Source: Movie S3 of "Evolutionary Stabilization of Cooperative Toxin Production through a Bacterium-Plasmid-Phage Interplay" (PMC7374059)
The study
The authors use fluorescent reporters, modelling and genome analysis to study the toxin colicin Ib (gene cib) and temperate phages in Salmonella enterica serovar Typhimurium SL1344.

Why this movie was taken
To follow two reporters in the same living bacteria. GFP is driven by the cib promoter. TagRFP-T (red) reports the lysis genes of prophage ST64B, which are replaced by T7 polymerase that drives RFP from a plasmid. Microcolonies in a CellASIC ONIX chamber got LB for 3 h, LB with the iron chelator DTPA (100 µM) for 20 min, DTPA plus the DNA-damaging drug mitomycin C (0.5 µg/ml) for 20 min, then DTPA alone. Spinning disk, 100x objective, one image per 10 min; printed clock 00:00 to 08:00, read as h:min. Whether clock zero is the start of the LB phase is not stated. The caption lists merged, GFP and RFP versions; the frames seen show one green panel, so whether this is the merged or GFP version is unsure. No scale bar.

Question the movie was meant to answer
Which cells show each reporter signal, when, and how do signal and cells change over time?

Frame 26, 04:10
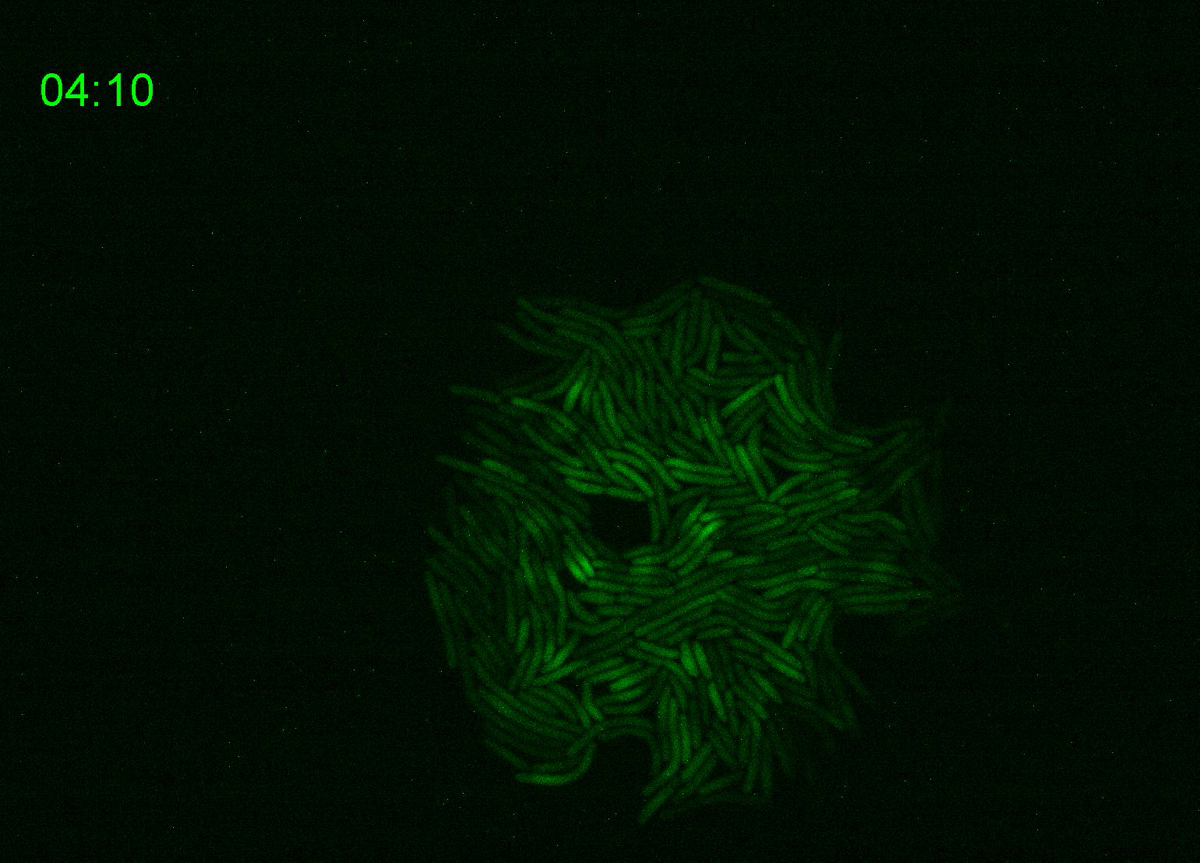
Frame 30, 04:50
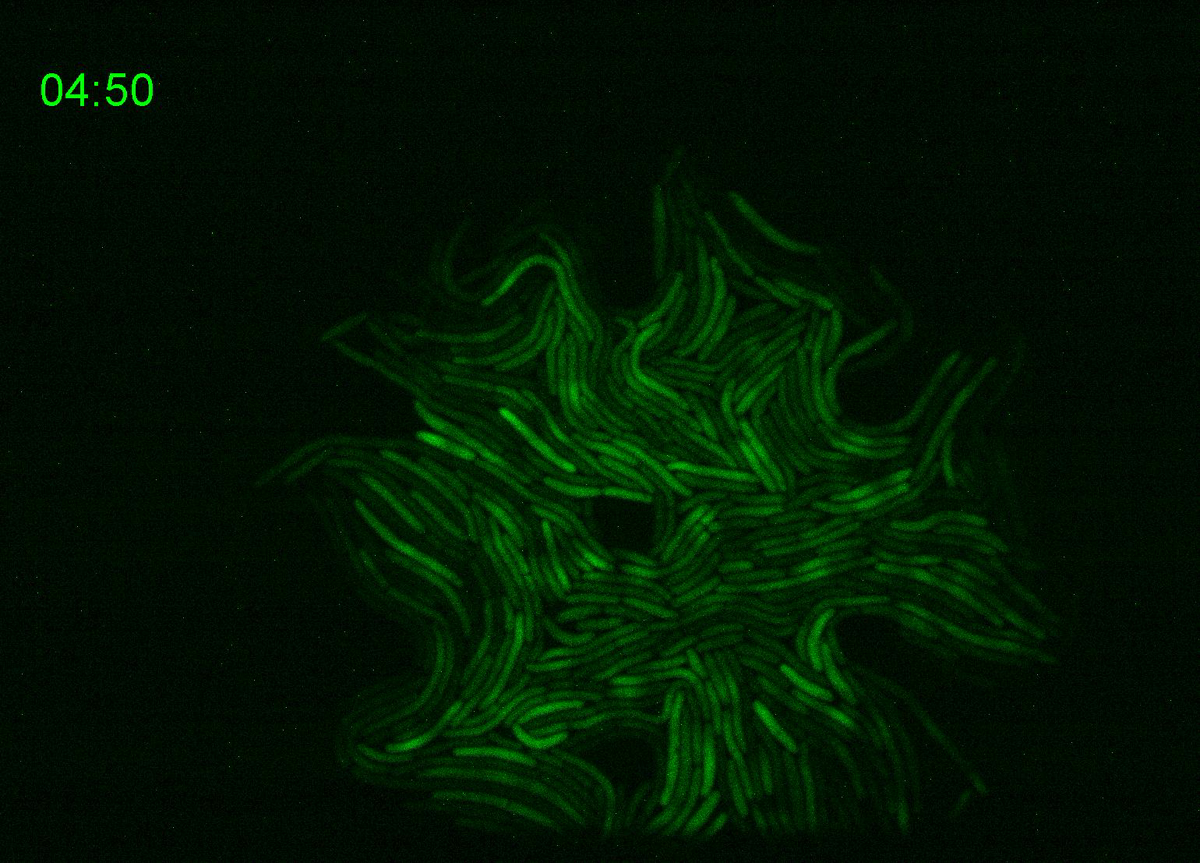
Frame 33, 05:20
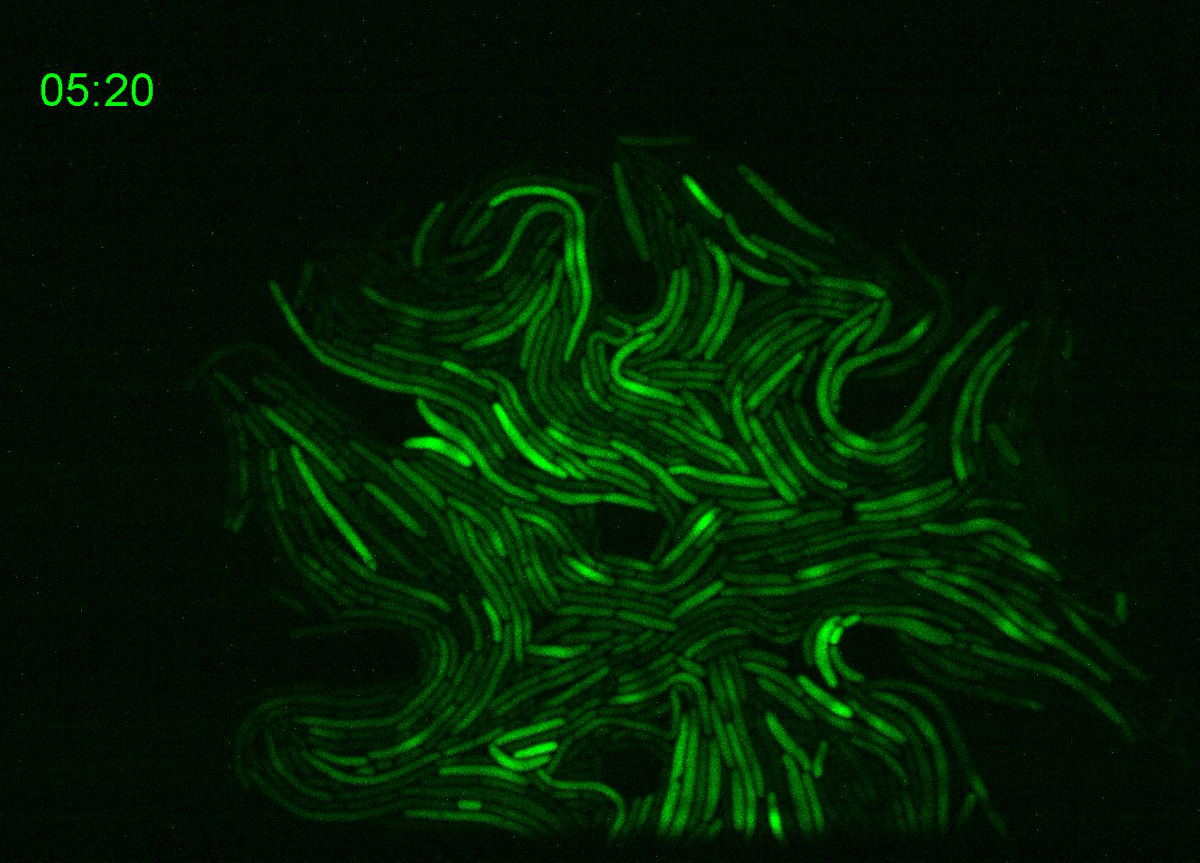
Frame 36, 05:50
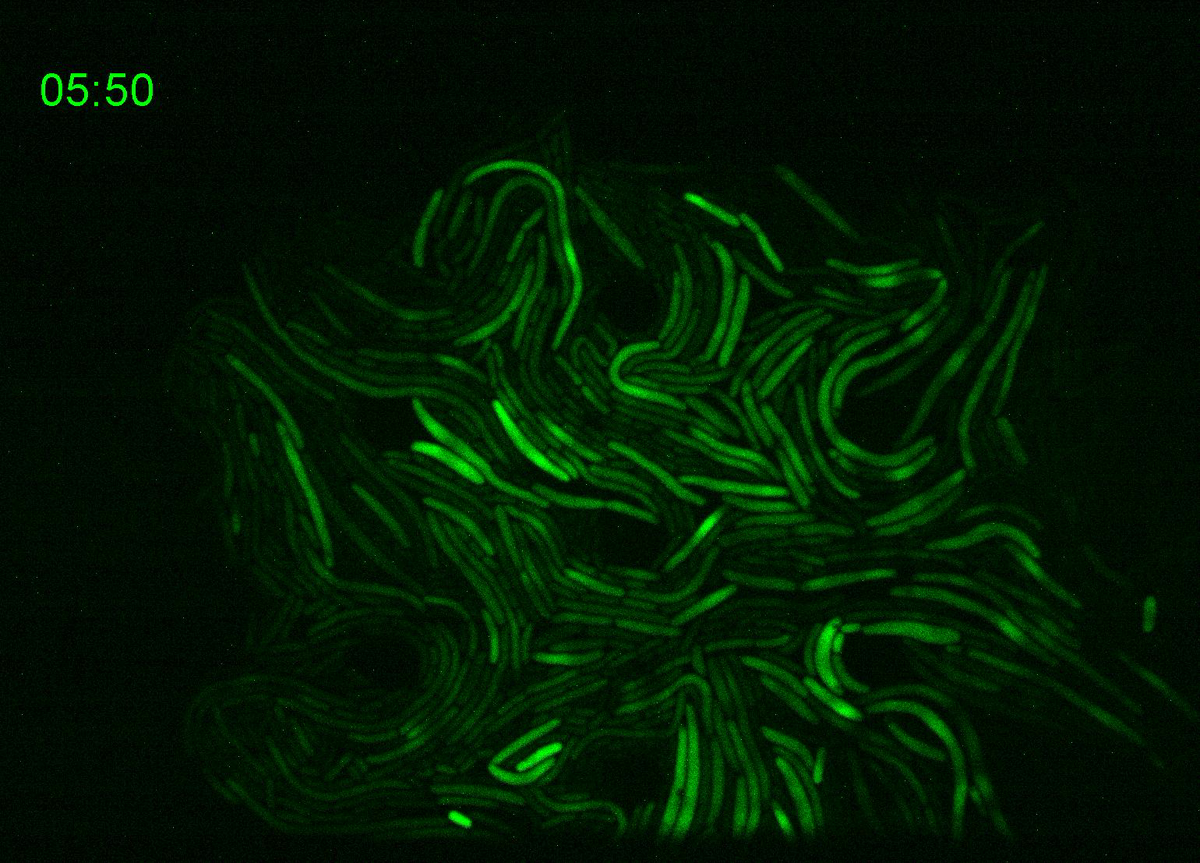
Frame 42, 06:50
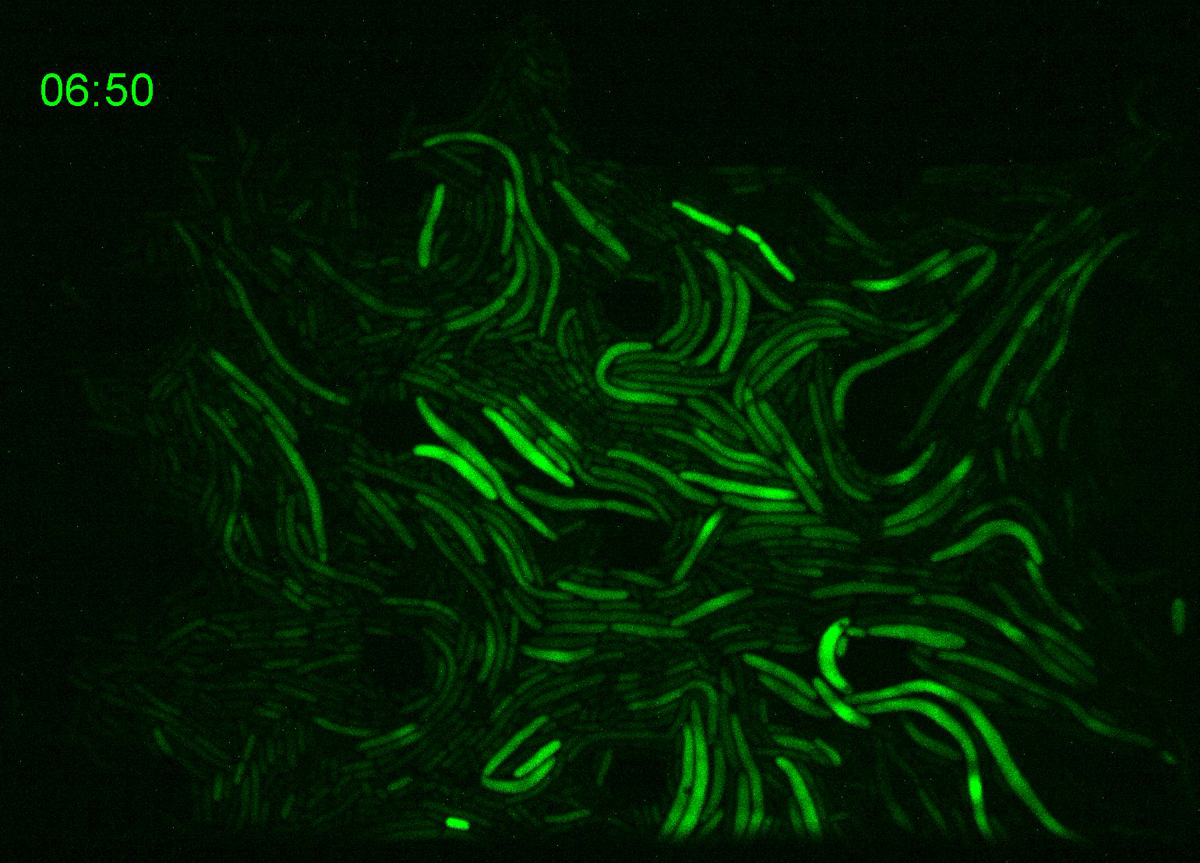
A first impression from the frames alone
Bright GFP patches stay pinned to the post corners while the colony grows past. Seen: at 03:50-04:10 two small groups beside the central post outshine their neighbours. From about 05:00 to 05:20, after filamentation, bright patches sit at almost the same two places. The right-hand one stays there to 07:00 and beyond, while the colony roughly doubles its width. Other early or strong leaders, the crescent cell and the left-flank pair, also lie against posts or notches. Inference: the brightness may belong partly to the place. Cells wedged at a post may tilt and give a longer light path, sit in better focus, be trapped as one lineage, or be stressed by confinement or local medium exchange. This would weaken a purely cell-intrinsic reading of who leads cib expression and is not explained in the notes. Many bright filaments lie away from posts, so it cannot explain all heterogeneity.

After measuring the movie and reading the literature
Bright spots by a post: perhaps tilted bacteria
Two bright green spots beside one chamber post stay nearly still while the bacterial colony grows, but they cover parts of cells and, in the one filament that was seen to leave its spot, the glow evened out without losing total light, so packing in depth is a likelier cause than a switched-on colicin gene, although depth was never imaged.

What cannot be settled comes first: this file has one colour and one focal plane, so no test here can prove why the spots are bright.

As Salmonella filaments crowd past the chamber's central post, two spots outshine their neighbours and barely move while the colony spreads. The right one lasts from frame 24 to the end; the left one from frame 24 to about 37, dipping near frame 29. They are the only 2 of 12 fixed hot spots that are very bright in both time windows, where random shifts give 0.25, with a threshold chosen afterwards. Two details were wrong: the right spot is 46 px, four to five cell widths, from the post, and the left one is gone by 06:10.

The spots are smaller than cells. In 7 of 7 frames (25-31) two or three neighbouring cells are bright together in the right spot and dimmer further down their axis. From frame 32 it is one end of one filament, 2.1-2.8 times brighter than its dimmest part. GFP moves freely in an undivided cell, so a promoter alone should not do this. One filament was seen to leave a spot: at the left corner, between frames 33 and 38, it swung away, its end-to-end contrast fell from 2.30 to 1.09 and its projected length rose from 46 to 62 px, while its total light tracked the whole frame within about 7%. That redistribution is seen; that it reflects tilt or stacking is inferred, at about 55%.

Several results count against this. It is a single filament; its total was still rising before frame 33 and was higher at frame 43. The right filament stayed uneven throughout, though it never left, so a peculiar cell held there remains a serious rival. Uneven filaments also occur away from the post (5 of 113 segments above 2.2). And disordered packing does not predict brightness; the correlation has the opposite sign in 9 of 9 frames.

Real induction by posts is unlikely but not excluded. Cells beside posts are not brighter on average in 0 of 2 other movies, and in this one they are dimmer in frames 26-29 and slightly brighter in 32-35, the highest post being the crescent cell's. Yet fixed hot spots lie near posts more often than area predicts (6 of 12 against 15%), an untested small number.

The source text, Figs 1-2, S1-S2 and Methods do not treat position or depth. Position-dependent intensity errors in microcolonies are published (PMC11368818). What remains is one example of a known caution.

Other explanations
1) Ordinary bright cells or sisters held there, with uneven GFP from a hidden septum, inclusion or real width difference (about 0.28). FOR: from frame 32 R is a single nearly immobile filament, so place and cell cannot be separated; uneven filaments exist away from posts. No lineage was tracked by computation. AGAINST: 2-3 neighbours bright together at R; the L filament evens out.
2) Real induction by place, confinement or local medium (about 0.1). FOR: near-post cells brighter in frames 32, 33 and 35 (1.07, 1.10, 1.05; null 0.97-0.98), and 6 of 12 fixed hot spots lie within 25 px of a post against 15% of area (S1 6 of 31 vs 13%, S2 2 of 7 vs 14%; small, clustered, not tested for significance). AGAINST: near-post cells are dimmer in frames 26-29 (0.88-0.90); at frame 33 the highest post is the crescent's (1.47), the central post being 0.97; no mean excess in S1 or S2; whole cells should brighten.
3) Chance and selection of two eye-catching spots (about 0.05): shift test against it, with the after-the-fact threshold.
4) Illumination or camera hot spot (about 0.02): background check against it.

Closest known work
Nearest: PMC11368818 (opened passages): single-cell intensity in microcolonies can depend on position and neighbours through optics and be misread as biology. Same caution; it treats widefield bleed-through and projection, not cells beside a post in a confocal slice. What is left as new is only this one example. PMC4208374 (opened passages): E. coli microcolonies form a second layer for mechanical reasons, seen by confocal z-stacks; under agarose, no posts. PMC10746221 (opened passages): chamber compression raises an Rcs-dependent GFP reporter in E. coli; precedent for rival 2, other promoter. PMC4675545 (opened passages): same Pcib-gfp reporter in fixed cells; nothing on chamber position in the passages read. PMC6180060, PMC8599862, PMC12106844: abstracts only, on defects, reorientation and verticalization.

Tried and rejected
General near-post GFP excess: not found in S1 or S2; in S3 it changes sign with time. Fixed strong hot spots in S1/S2: not above chance. Low orientational order as predictor: came out against it; both spots lie in low-order places (percentiles 0.04-0.34) but low-order regions are not brighter overall. Illumination pattern: rejected. Automatic tracing of R failed in frames 29-31 and is not used there. The 'early filament' control traces gave max/min 3.32 and 1.61; the first runs into near-background ends of a faint cell, so it is no clean control. RFP or a constitutive reporter: absent from the file.

